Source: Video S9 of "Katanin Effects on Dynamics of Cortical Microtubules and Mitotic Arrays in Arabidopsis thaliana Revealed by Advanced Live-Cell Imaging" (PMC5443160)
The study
The authors use live imaging to compare microtubule organisation and dynamics in interphase and dividing epidermal cells of wild type (Col-0) and ktn1-2, a T-DNA knockout of KATANIN 1, which encodes the catalytic subunit of a microtubule-severing enzyme.

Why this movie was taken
It belongs to the recordings of mitosis and cytokinesis, and corresponds to a ktn1-2 example. It shows petiole epidermal cells of a living seedling, with no drug treatment. Green is GFP-TUA6, a tubulin marker that labels microtubules. Single panel, spinning disc 3D time-lapse; each Z-stack took 8.3 s. The printed clock runs from 0 to 01:13:53.005 (read as h:min:s) over 73 frames, so about 1 min per frame. Scale bar 10 µm.

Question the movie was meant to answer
How do the microtubule arrays of dividing cells change in shape, position and extent over time when KATANIN 1 is absent?

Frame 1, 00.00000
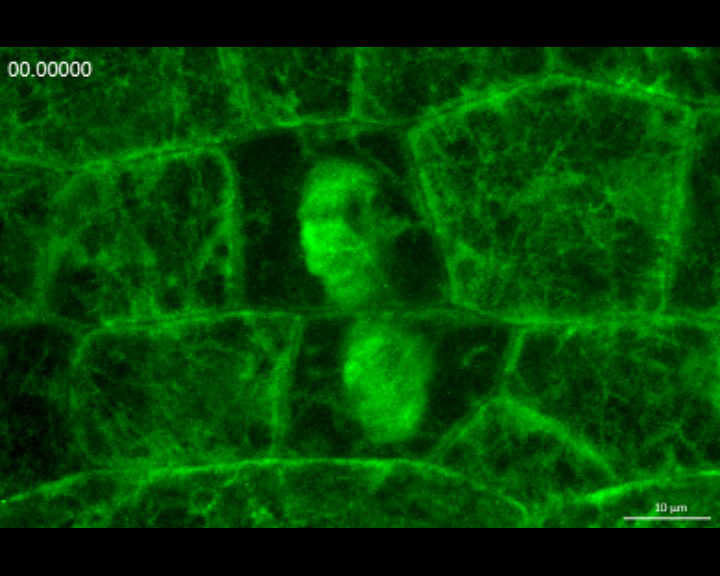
These are petiole epidermal cells of an Arabidopsis seedling, reported by GFP-TUA6, which labels microtubules. In interphase these polymers form a cortical array under the plasma membrane. A dividing plant cell typically gathers its microtubules into a preprophase band, then a spindle, then a phragmoplast: two opposed sets of microtubules that guide vesicles to the growing cell plate and expand outward until the plate meets the parental wall. Katanin 1 severs microtubules, releasing new ones from their nucleation sites and trimming or removing others. This movie, taken as ktn1-2, asks how the division arrays form, hold their position and expand without it; wild type is not shown here for comparison.

Two neighbouring cells in adjacent files are already dividing. Each has concentrated its microtubules in a dense central body about 10 µm wide and 15 µm or more long, while its cortex is nearly empty; surrounding interphase cells keep irregular cortical networks. Neither cell shows a preprophase band, so both have probably passed prophase. The upper array is uneven and curved, with faint striations running across its long axis and a few strands reaching into the cytoplasm; the lower is more compact. Whether each is a spindle or an early phragmoplast cannot be settled from this frame, because no chromosomes or cell plate are labelled.

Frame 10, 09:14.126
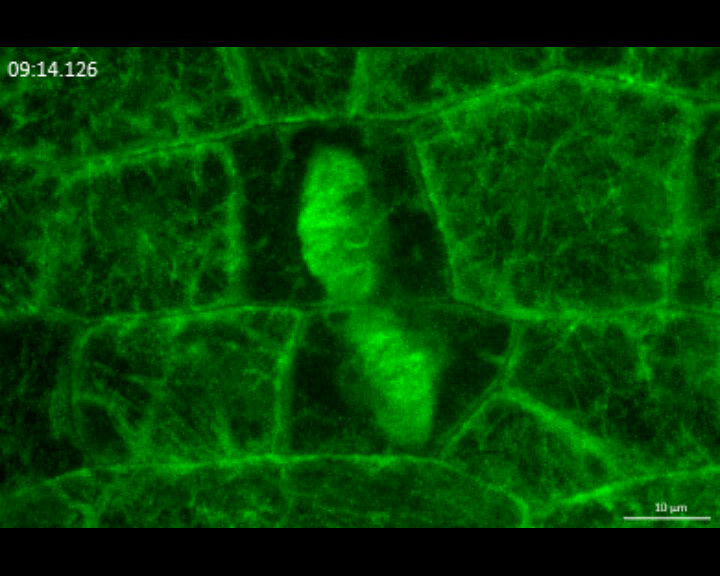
Both cells remain in division, with nearly empty cortices, and are organising their central arrays into better-ordered sheets of microtubules. The lower cell changes most. Within about four minutes its rounded, patchy body begins to narrow and tilt, and it is now an oblique array roughly 18 µm long with fine striations across its long axis. The upper cell's array fills its internal gap and becomes straighter and more even, with similar cross-striations, but extends only slightly.

Microtubules crossing the short axis fit young phragmoplasts, whose long axis marks the plane of the future plate. This makes that reading more likely, but a broad spindle is not excluded: no clear plate midline or separated chromosomes can be seen. The narrowing probably reflects turnover and realignment of microtubules, perhaps with some rotation of the whole array. The tilt could reflect poor positional control without katanin, though the tapered, irregular cell might also favour it, and there is no wild type here to compare.

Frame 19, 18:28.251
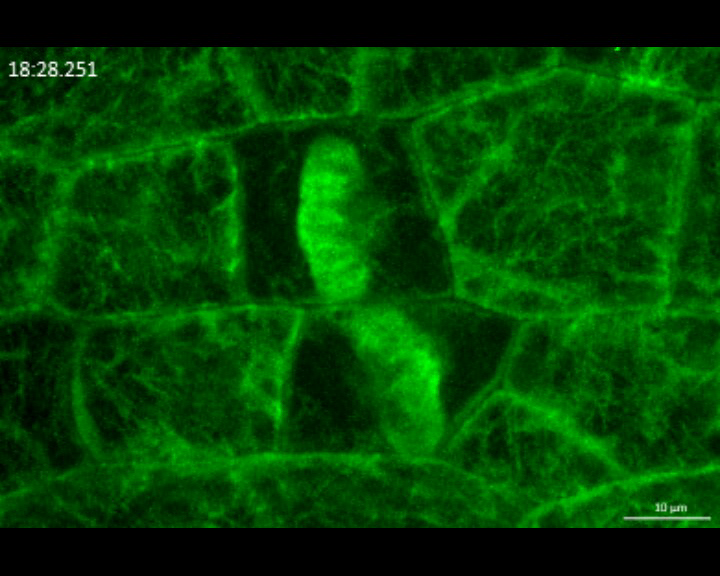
Both cells hold their arrays in place and lengthen them only slightly, which fits slow phragmoplast expansion. The upper array gains just under 1 µm, mostly toward the outer parental wall, which is still nearly 4 µm away; its flanks straighten while its cross-striations stay clear. The lower array bends: its far end comes within about 1 µm of the opposite wall and its convex flank becomes brighter, suggesting uneven microtubule density or a sheet tilted in depth.

Neither array has split into separating half-spindles over 18 minutes, which favours phragmoplasts over spindles, although delayed mitosis could also look static. In wild-type phragmoplasts, microtubules are normally lost from the older centre as new ones form at the edge. Here no central gap appears, but a ring viewed side-on could hide one. Poor microtubule removal without katanin might contribute.

A third cell, at the edge of the field, is gathering microtubules in a patch about 5 µm wide against one wall, brightening steeply from about 12 minutes. Parallel strands run from the patch into that cell, so this is probably a preprophase band forming, though most of the cell lies out of view. The large neighbour beside the upper cell gathers coarse strands near their shared wall, probably interphase remodelling, though a shift in focal depth could also expose them.

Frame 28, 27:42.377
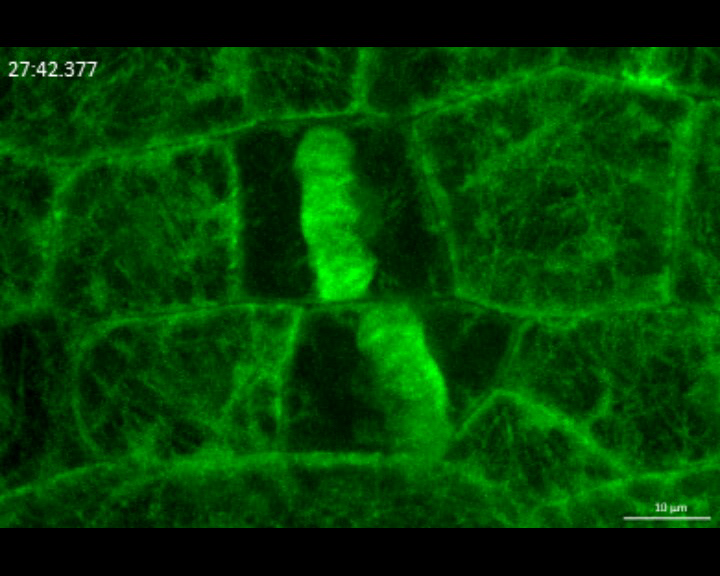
Both phragmoplasts are compacting across their short axis as they grow toward the parental walls. The upper array thins at mid-length from about 8 to 7 µm and its outer end advances about 2 µm, stopping roughly 2 µm short of the outer wall; its other end already abuts the shared wall. The lower array loses its diffuse flank, straightens slightly and now meets the opposite wall, where its signal is weaker. Narrowing without separation of two halves further favours phragmoplasts over spindles; shorter or more tightly aligned microtubules probably produce it.

Microtubules still fill each array from end to end, with coarse, wavy cross-striations and a flared corner on the upper one. In wild type the older centre normally clears as the edge advances, so this persistence could reflect poor removal without katanin, though side-on overlap could still mask a gap. A faint, rounded body has appeared against one flank of the upper array. It may be a reforming daughter nucleus with tubulin around it, which would also fit cytokinesis, but nothing labels chromatin here.

The coarse strands noted in the large neighbour have gone within minutes, and similar branched strands come and go in another interphase cell. Moving cytoplasmic strands now seem likelier than lasting cortical remodelling.

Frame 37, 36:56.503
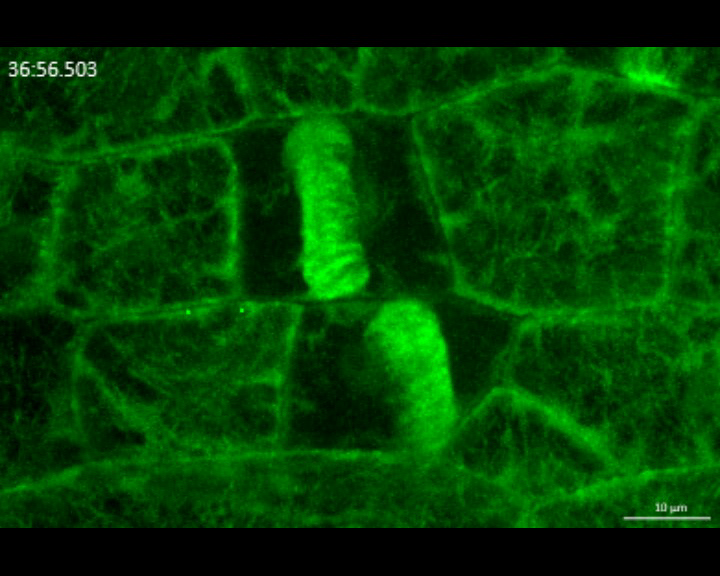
Both phragmoplasts are settling at the parental walls while their microtubules persist along the whole plate. The upper one grows the last 1 to 2 µm outward and its outer end now reaches the outer wall, so it spans the cell at about 23 µm. Its two ends widen to nearly 8 µm while the middle stays near 6 to 7 µm. Coarse, curved bundles fill the inner end, suggesting that newer or longer microtubules are accumulating at the edges.

The lower phragmoplast loses much of its bend and stands more upright as its end at the shared wall shifts 1 to 2 µm. The upper array's facing end moves slightly the other way, so the two attachment sites separate further. The ends are evidently not yet fixed. Plates in neighbouring plant cells usually avoid meeting at one point, but whether that drives this shift is a guess.

Neither array opens a central gap even with both ends at the walls, which fits slow microtubule removal without katanin, although side-on overlap still limits that reading.

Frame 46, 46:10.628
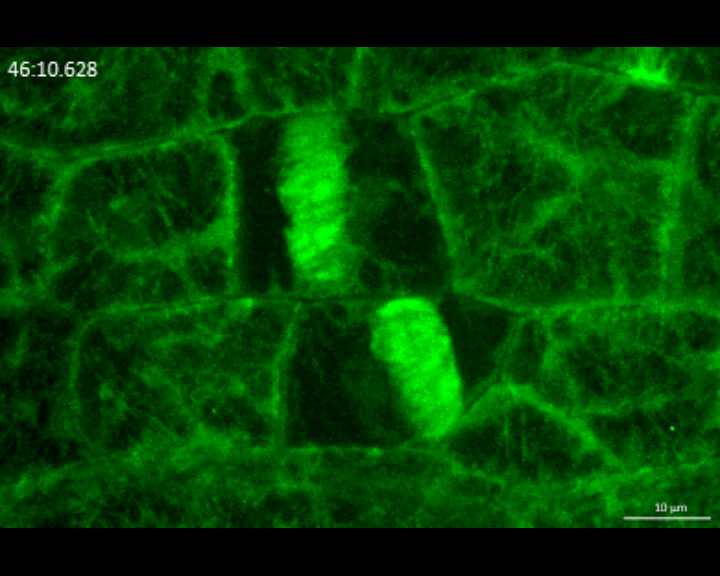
Both phragmoplasts begin to show their two opposed microtubule sets, as a thin dark midline appears along the plate from about 42 to 45 minutes. It is clearest in the lower array's half next to the shared wall and faint at the upper array's outer end. It is probably the midzone flanking the unlabelled plate, and it strongly supports phragmoplasts over spindles.

The upper phragmoplast also starts to disassemble at the shared wall. The loss comes late: the inner end keeps its dense bundles for about six minutes, then within roughly three it fades, frays and draws back 1 to 2 µm. The outer end holds its signal, so the loss is local. The retreating end also shifts 1 to 2 µm further from the lower array.

In wild-type roots the centre clears first, while microtubules persist at the growing edge (PMC7866812), so this order looks reversed. It may reflect poor removal without katanin, but the middle could equally be a leading edge still growing toward the cell's front face.

The lower phragmoplast fills its formerly weak far end with sharper flanks, and leans further as that end shifts from the outer wall toward the foot of the neighbouring oblique wall. Faint strands appear beside the upper array's inner end, perhaps early microtubule return in a daughter cell.

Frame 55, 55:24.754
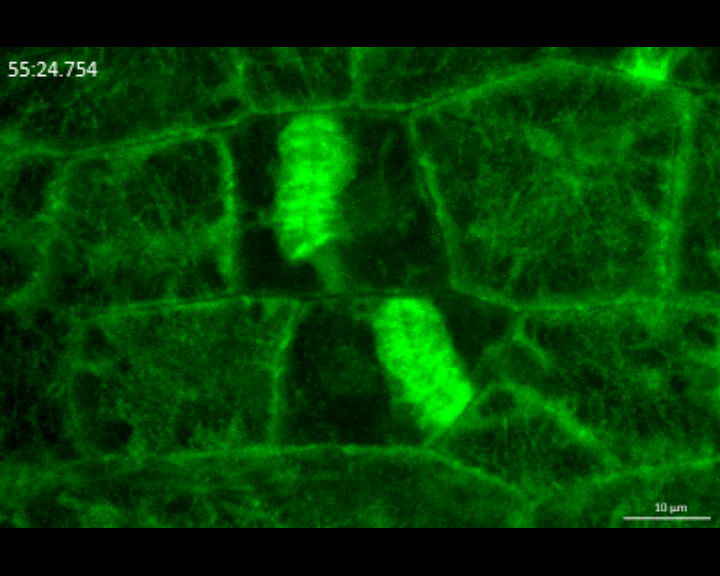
The upper phragmoplast is dismantling from one side: its inner end withdraws from the shared wall at about 0.4 µm per minute, and the gap grows from about 2 to roughly 5 µm. A fainter stalk, about 2 µm wide, still bridges it. This is probably cytoplasm and sparse microtubules along a cell plate that has already attached there, although the plate itself is unlabelled. Bright bundles persist at the receding edge, so loss is local rather than a general fading.

The dark midline now runs along nearly the full length of the upper array and most of the lower, so the opposed microtubule sets stay aligned across the plate while one end is lost. The upper array's outer end has brightened and broadened to about 8 µm; microtubules can still build up there. One-sided clearing suggests the remaining array serves unfinished plate. Late removal may reflect missing katanin, but this shows that removal can proceed without it.

The lower phragmoplast stays dense. Its far end moves about 1 µm further from the outer wall and now lies against the oblique neighbour wall, leaving a dim tail where it was. The plate may be shifting toward a new attachment site, or a deeper part may be coming to dominate the view. Neither cell has yet rebuilt an obvious cortical array.

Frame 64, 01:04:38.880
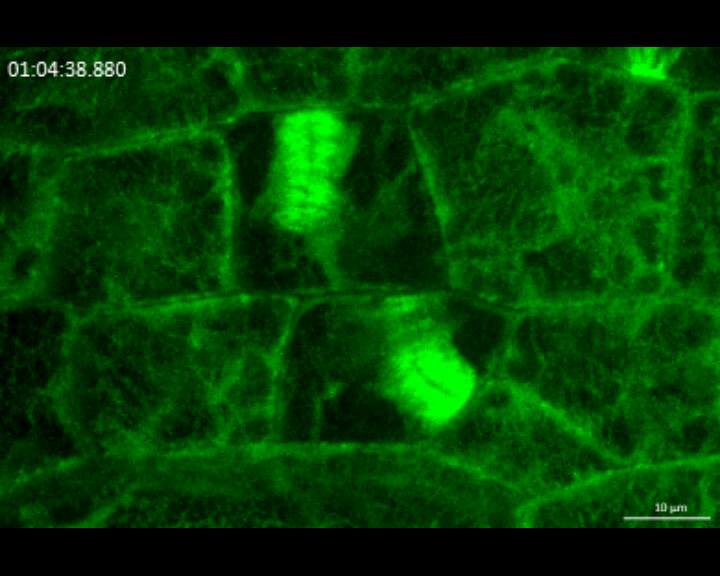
Both phragmoplasts are now dismantling from the wall their cells share, leaving active arrays at their opposite ends. The upper one loses about 3 µm of its inner end by roughly 58 minutes and then pauses, with the faint stalk still joining it to the wall. The lower one clears later: between about 59 and 62 minutes its shared-wall half dims, leaving a small patch at the wall and a dense body 8 to 10 µm across against the oblique wall at the far end.

The midline sharpens within each dense array. In the lower one it has become curved, with its far part turned so that the plate would meet the oblique wall nearly at right angles. New plant walls often join older ones at about that angle, so this could be late steering of the plate; a sheet curved in depth could look similar.

One-sided clearing resembles the polarised cytokinesis known in vacuolated plant cells. Removal is late but locally quick without katanin, so other depolymerising activities probably drive it.

Fine strands now cross the daughter cells, perhaps microtubules returning along cytoplasmic strands.

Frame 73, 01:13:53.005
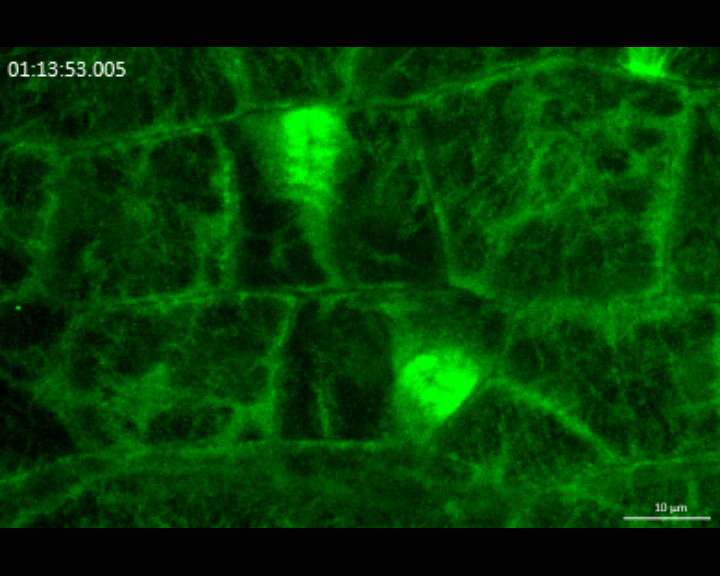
Both phragmoplasts keep clearing away from the shared wall, so cytokinesis now seems confined to the last unfinished part of each plate. The upper array shortens from about 15 to between 11 and 12 µm, mostly between 65 and 70 minutes, and narrows slightly to about 7 µm. Its retreating end tapers into the faint stalk, while the outer end keeps its midline and cross-striations: the opposed microtubule sets remain organised as the array shrinks.

The lower phragmoplast's leftover patch at the shared wall fades steadily and is barely distinct by the end. Its dense body shortens along the plate from about 10 to 8 µm and its midline to a short bar that still points toward the oblique wall. A diffuse cone remains behind, perhaps cytoplasm with free tubulin or sparse microtubules.

Local disassembly therefore works without katanin, but neither phragmoplast finishes within 74 minutes. That fits prolonged cytokinesis, although wild type would be needed to show the delay. Fine strands in the daughter cells change shape and come and go, favouring cytoplasmic strands; no clear cortical array has returned.

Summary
Two neighbouring petiole cells carry out cytokinesis by moving their microtubules from the cortex into a central array. At 0 min each array is a compact body, about 18 µm long in the upper cell, and its stage is ambiguous. By 9 to 18 min both have ordered cross-striations, consistent with phragmoplasts, whose opposed microtubules guide vesicles to the cell plate. The upper array's outer end advances about 5 µm in 37 min, so the array spans the cell at about 23 µm, while the lower one bends, straightens and shifts its ends along the walls.

Microtubules fill both arrays end to end until about 43 min. A dark midline then appears, from about 42 to 45 min, and runs along most of both arrays by 55 min; it strongly supports phragmoplasts. The upper array clears from the shared wall, steadily from about 44 to 58 min and again at 65 to 70 min; the lower follows from 59 to 62 min. At 74 min dense arrays about 8 and 11 to 12 µm long remain at the opposite ends, so neither cell has finished and no clear cortical array has returned.

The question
The movie answers the question partly. In these presumed ktn1-2 cells, phragmoplasts form, expand slowly (about 0.13 µm per minute at the upper array's free end), shift or bend (lower cell, 18 to 64 min) and retain microtubules along their length. They later shrink from one side (46 to 74 min), so local microtubule removal can proceed without katanin 1, though apparently late.

For these two cells the recording starts after any preprophase band and shows no clear spindle. A third cell probably forms a band, but only its edge is in view. This movie alone cannot show that expansion is slow or misplaced because of the mutation: it has no wild-type panel, no plate or chromosome marker, and only two dividing cells. In Video S8 of the same study, whose caption gives no genotype but whose interphase cells have ordered cortical arrays, a phragmoplast shows its midline within a minute or two of forming and widens from about 6.5 to 12 µm in some 8 min. That fits slower progress here, and slower phragmoplast expansion is reported for ktn1-2 roots (PMC7296145). The Video S8 phragmoplast also shows no central gap side-on, so the lack of a gap here is weak evidence for failed removal.

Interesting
Both phragmoplasts clear first at their shared wall, more than ten minutes apart. A local cue there, or simply earlier plate attachment, could explain this. I am confident of the pattern but not the cause. One-sided clearing is also seen in Video S6, and unilateral plate growth occurs in roots of another katanin mutant, fra2 (PMC7866812). Imaging many pairs and isolated dividing cells with a plate dye such as FM4-64 would test it.

The lower phragmoplast's far end moves from the outer wall onto the neighbouring oblique wall between 37 and 58 min, and by 64 min its midline curves to face that wall nearly at right angles. This could be late correction of the plate, weak guidance, or a deeper part of the plate coming to dominate the view. I am confident of the movement but not its cause. Marking the division site with POK1 or TANGLED, with 3D reconstruction in both genotypes, would separate these.

A cell at the field's edge builds a bright patch about 5 µm wide at its wall, with parallel strands running from it, rising from about 12 min, strong by 33 min and persisting to the end. It is probably a preprophase band seen where it meets the wall, since bands in Videos S5 and S8 look alike there; another phragmoplast's edge is less likely but possible. I am moderately sure. A wider field with a chromosome marker would tell.

